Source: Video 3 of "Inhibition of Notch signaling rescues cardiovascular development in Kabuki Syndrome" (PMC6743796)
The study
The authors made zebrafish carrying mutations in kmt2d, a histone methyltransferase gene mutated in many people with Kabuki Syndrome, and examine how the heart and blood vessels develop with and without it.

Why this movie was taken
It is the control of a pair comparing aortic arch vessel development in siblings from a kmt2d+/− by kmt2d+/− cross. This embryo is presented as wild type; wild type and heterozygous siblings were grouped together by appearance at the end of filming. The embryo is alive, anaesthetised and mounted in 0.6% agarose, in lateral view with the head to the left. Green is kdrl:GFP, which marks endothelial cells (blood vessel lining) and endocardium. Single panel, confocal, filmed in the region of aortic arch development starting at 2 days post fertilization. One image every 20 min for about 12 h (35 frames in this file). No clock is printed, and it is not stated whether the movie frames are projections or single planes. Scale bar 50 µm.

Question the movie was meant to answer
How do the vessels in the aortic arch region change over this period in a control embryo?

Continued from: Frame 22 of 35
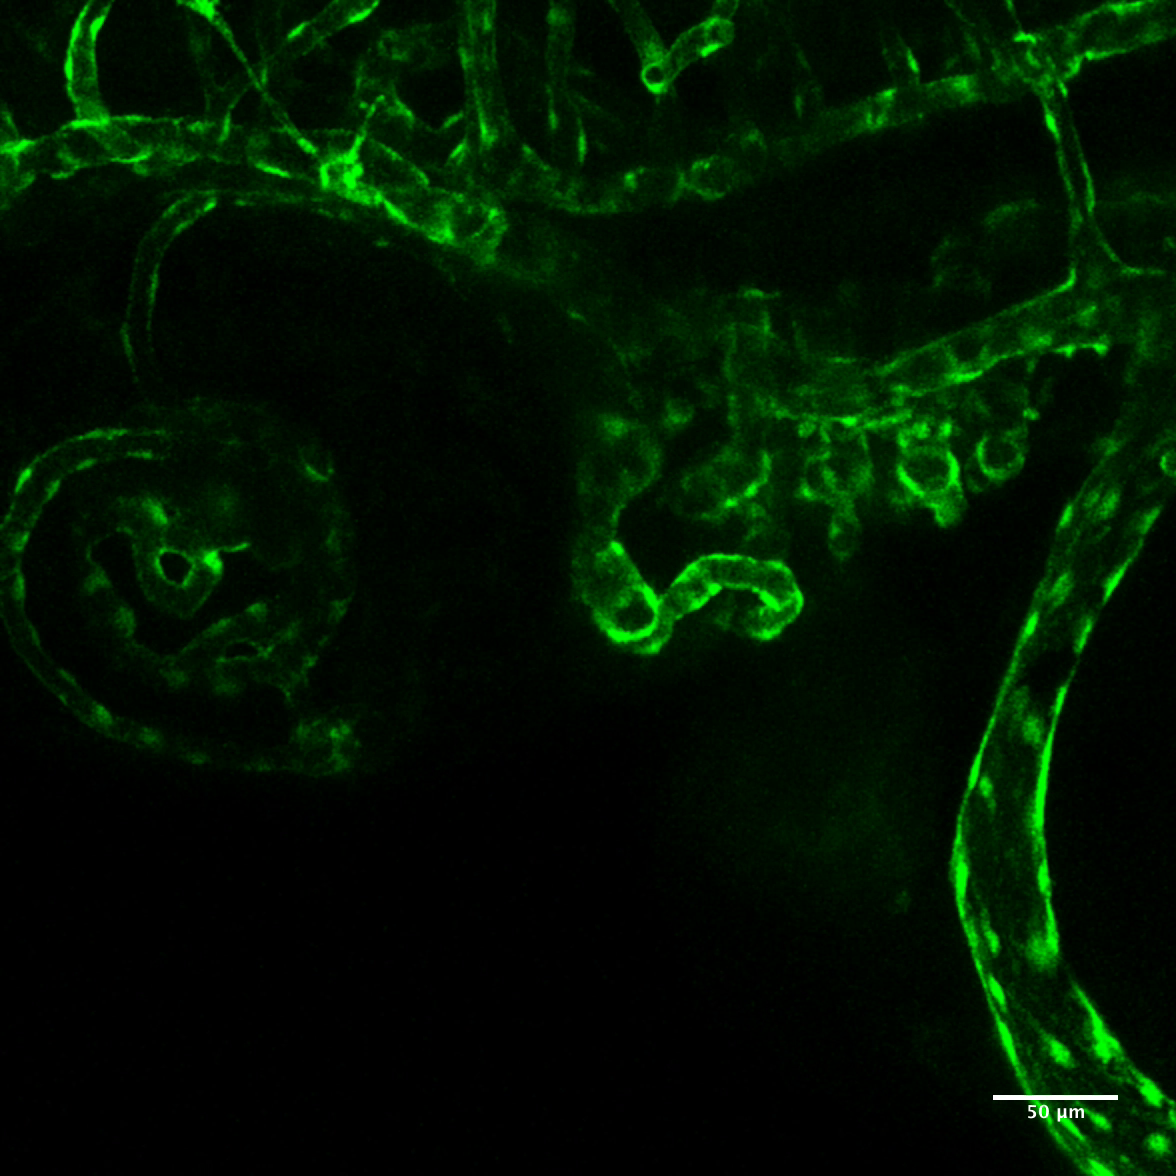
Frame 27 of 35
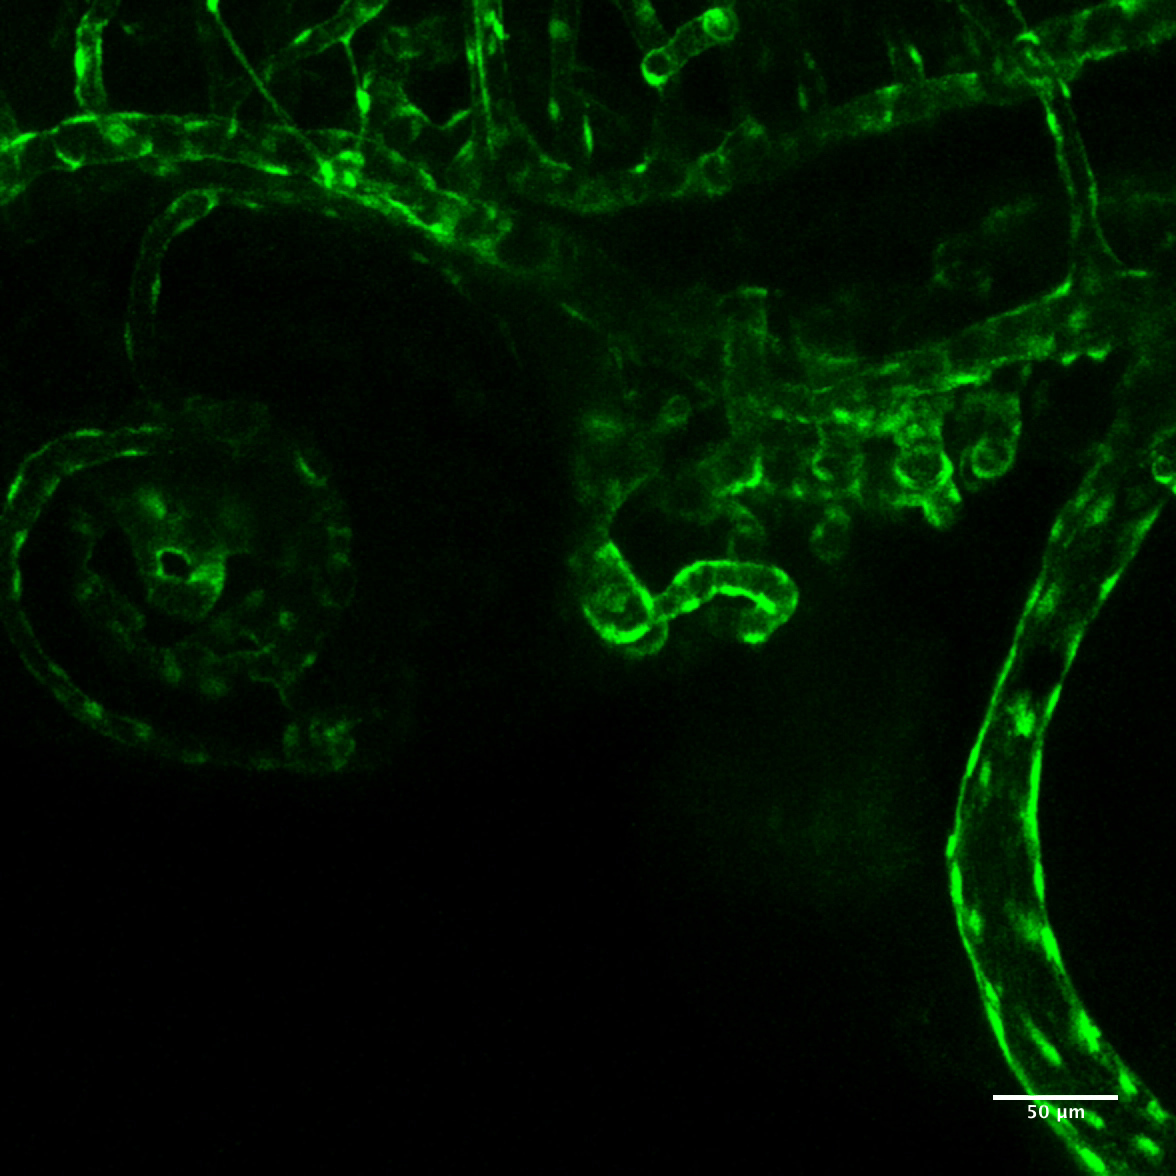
The posterior arch sprouts resume reshaping and begin to be linked ventrally. The foremost sprout's lower loop, faint before, becomes a clear two-walled outline just above the opercular branch; they may be about to connect, but overlap at different depths is possible and no continuous lumen is visible. A faint, broken strand now runs between the lower corners of the foremost and third sprouts, perhaps cells joining neighbouring arches. In other work, separate progenitors lying between the arch clusters build the connecting ventral aorta [PMC7847271]. The third's ventral bulb becomes a clearer ring, but the endothelium joining it to the cavity above fades, so it may have detached or now connects out of plane. The hindmost bud keeps its ring, and an outer wall can be followed from it up to the longitudinal vessel, as in a hollow arch. The second's tip looks more forked, perhaps from leading cells probing ahead.

The first arch just above its bend narrows further, from about 17 to 11 µm, while the opercular branch stays broad and the crescent below the bend becomes a small lobe. The common cardinal vein barely narrows. A few of its flattened cells shift back up by several micrometres while others hold level, weakening my earlier hint of steady downward migration; one cell lower down becomes spindle-shaped along the vein, consistent with local wall rearrangement.

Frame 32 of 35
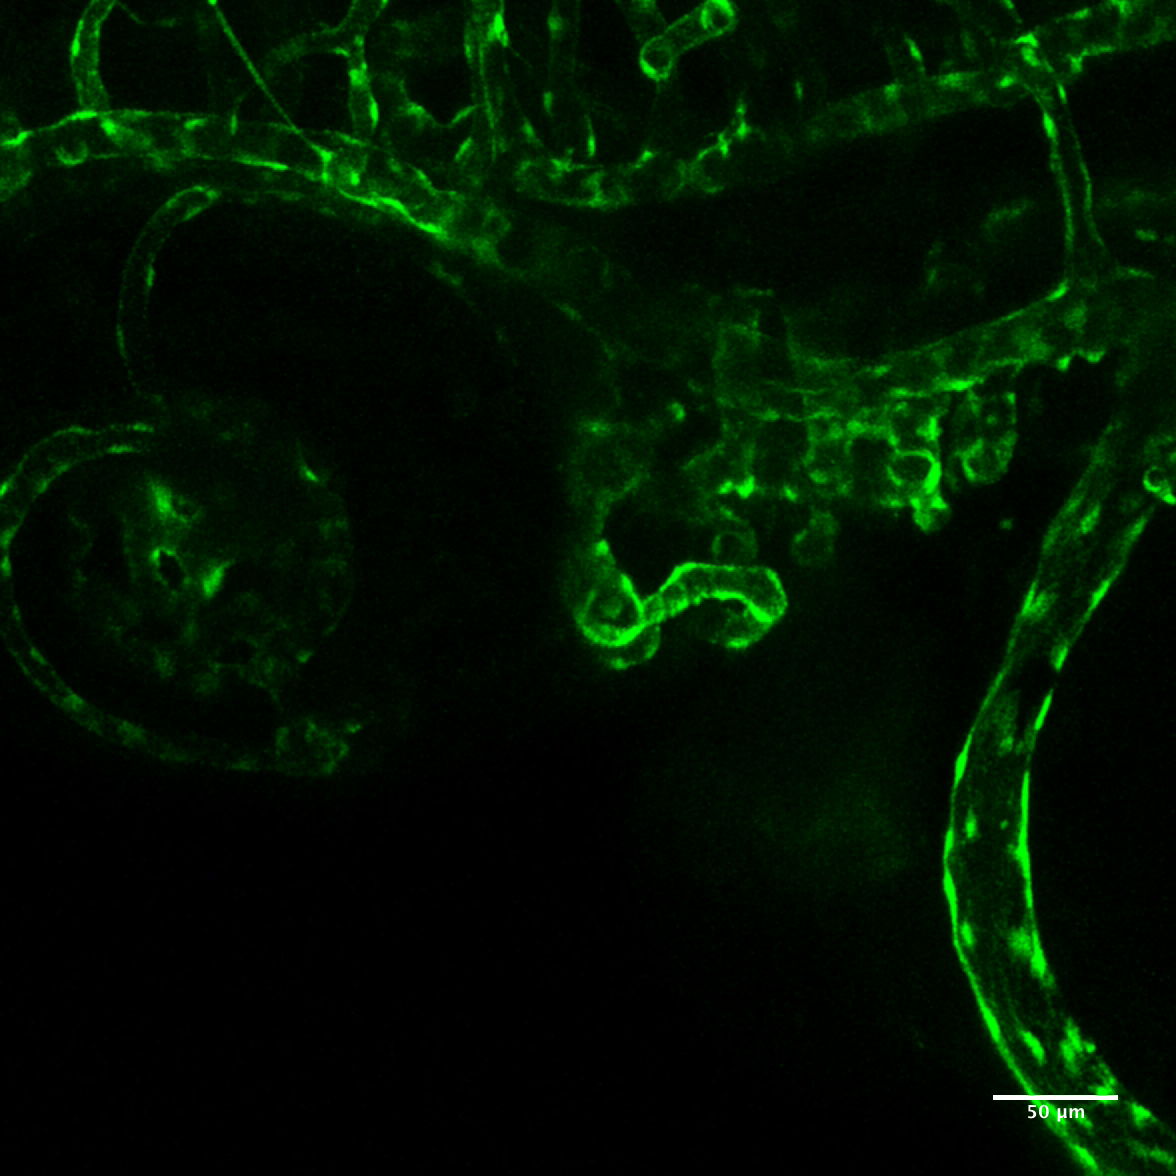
The posterior arches are settling into a connected framework. The foremost sprout's ventral loop rounds into a clear ring about 15 µm across without descending, its lower edge almost touching the opercular branch. Its endothelium still separates their cavities, so contact is plausible but a shared lumen is not shown. Boxy dark spaces now stand out between neighbouring sprouts. They are darker than the hollow vessels beside them, about as dark as the gaps between buds at the start, so they are probably arch tissue without vessels, framed by arches at the sides and by the patchy ventral strand below. The hindmost ring keeps its place below its outer wall. The second's tip looks more compact at this point, although a short backward prong shows through much of the interval.

The lobe below the first-arch bend grows about 4 µm downward and now has a rounded outline. This suggests a new ventral limb of the first-arch vessel; the study's 3 dpf control has a vessel limb at this site.

One flattened cell in the common cardinal vein descends about 20 µm over 100 minutes, while the cell below moves only a few micrometres. This steady, local shift revives the case for migration within the wall, which my last note had weakened. The vein itself bows slightly farther forward and narrows by a few micrometres at most.

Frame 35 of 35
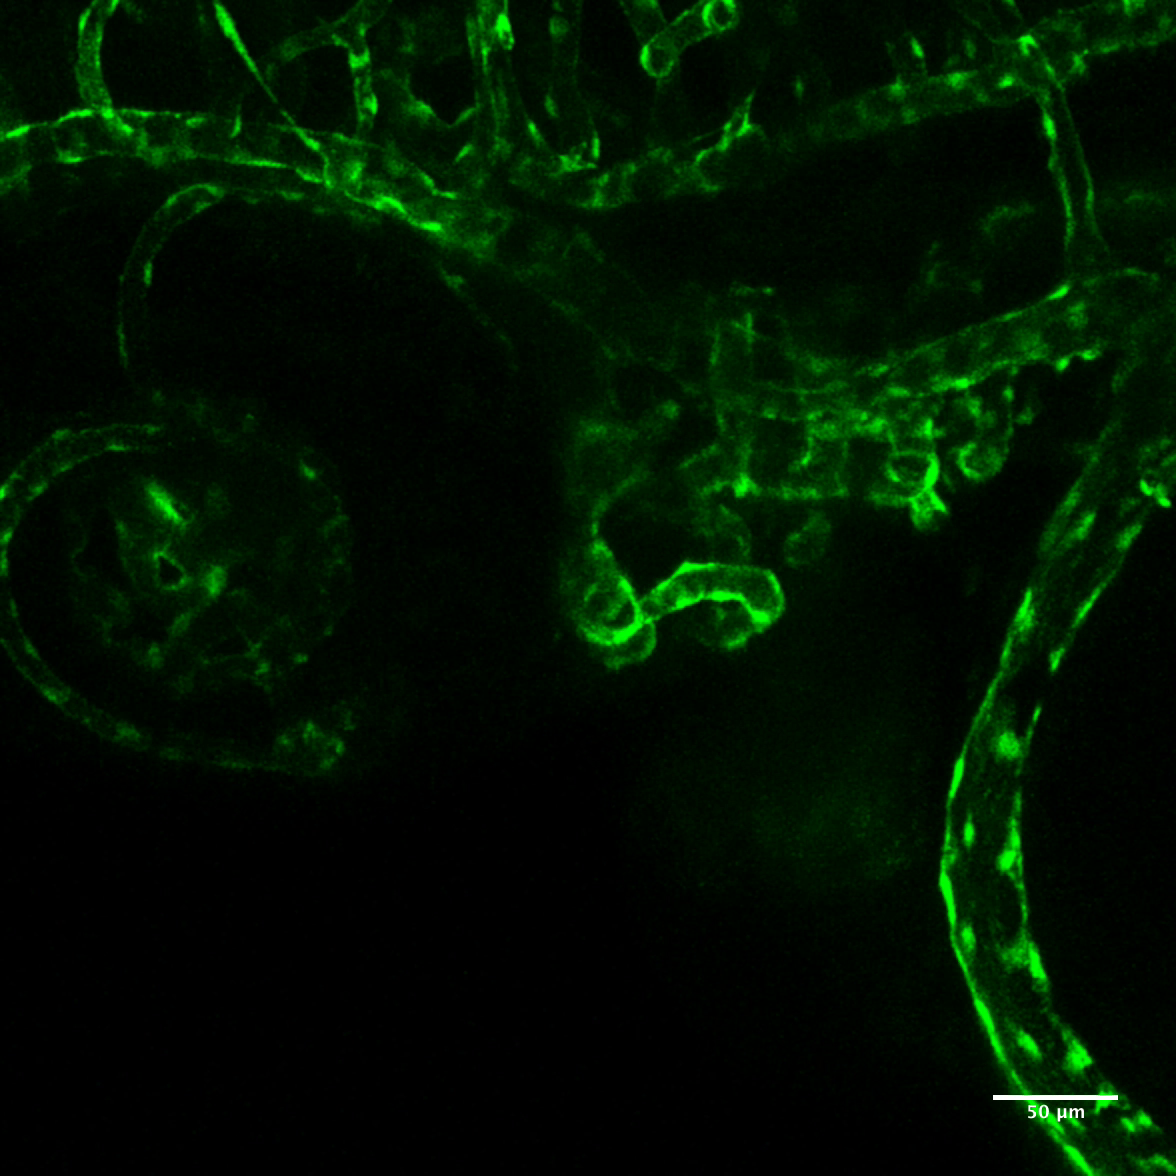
The posterior arches end the movie still assembling, and the visible change is in the links between them. The strand along their ventral corners, patchy until now, becomes nearly continuous from the foremost sprout back to the second from the back, completing the boxy outlines around the dark tissue between arches. This may be a cross-connection forming between arches, as cells join neighbouring ventral ends, or walls overlapping at different depths; the study's 3 dpf control shows an endothelial network in a similar position. The foremost sprout's ventral ring becomes fainter and less regular without advancing into the opercular branch, so contact remains unproven. The second sprout's tip is again clearly forked, consistent with leading cells that extend and retract.

The common cardinal vein bows forward only 2–3 µm. Some wall cells turn from faint or elongated profiles into compact, brighter bodies, from rounding or slight tilt; no division is visible. None descends more than about 5 µm, so the earlier migration was not sustained.

Over the whole recording, this control embryo turns a row of rounded buds into longer, hollow-looking arches with a ventral linking strand, while the first arch thins above its bend. Blood flow and the arches' deep ventral connections cannot be judged here.

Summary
Endothelial cells enlarge, hollow and link the posterior aortic arches from a row of buds beneath a longitudinal vessel. At 0 h, the kdrl:GFP endothelium already lines a broad first arch and opercular branch, with four rounded buds behind; even the hindmost, the smallest, is a ring with a dim centre. By 2 h 20 min the foremost sprout's lower tip meets the outline of the opercular branch and the third from the back has extended a ventral knob. By 5 h 20 min the third carries a bulb with a dark centre, about 9 µm beyond its starting reach after allowing for drift. From about 5 h to 8 h 40 min the first arch thins just above its bend, to roughly 11 µm from 26 µm at the start, while the opercular branch, which had broadened from about 13 to 15–16 µm, stays wide. By 8 h 40 min a faint strand begins to join ventral corners of neighbouring arches, and by 11 h 20 min it is nearly continuous. A lobe grows below the first-arch bend. The common cardinal vein narrows from about 60 to 36 µm midway over the yolk, two thirds of it by 2 h 20 min; its wall cells rearrange locally, though slight tilt could contribute. Blood flow is not visible.

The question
The movie answers this partly. In this control embryo, simple buds become longer, hollow-looking arches linked along their ventral corners, while the first arch thins and the opercular branch broadens. Frames 1, 5 and 8 show the foremost sprout reaching the opercular branch; frames 8, 12 and 17 show the third sprout's finger and bulb forming; frames 12, 17 and 27 show the first arch thinning; frames 22, 27 and 35 show the ventral strand appearing and filling in. The hindmost ring persists throughout with a varying width. No ventral junction is convincing, but this does not show that the arches end blindly: the ventral aorta lies near the midline, and in other embryos arches 5 and 6 carry flow from about 52 hpf [PMC10114070]. The foremost sprout and opercular branch may simply overlap. Uncertain depth, arch identity and flow limit the reading, and one control embryo cannot show what kmt2d loss changes.

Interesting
The third sprout's ventral bulb loses its visible link to the endothelium above by 8 h 40 min, then lies a few micrometres farther forward and fainter at the end. Its cells could be detaching, or remain joined out of plane. Confidence is low; photoconverting the bulb and imaging full stacks would distinguish these.

The upper first arch fades and narrows to less than half its starting width by 8 h 40 min while the opercular branch keeps its larger width and signal. Blood might be shifting between routes as the upper segment regresses. Confidence is moderate for the thinning and low for the cause, since a focus change could contribute; gata1:dsRed imaging and vessel measurements in stacks would test it.

A strand fills in between the ventral corners of the arches over the last three hours. It could be cells that join neighbouring arches, as progenitors between the clusters do when they build the ventral aorta [PMC7847271], or overlapping walls. Confidence is low to moderate; photoconverting cells between two arches and following them in stacks would test it.

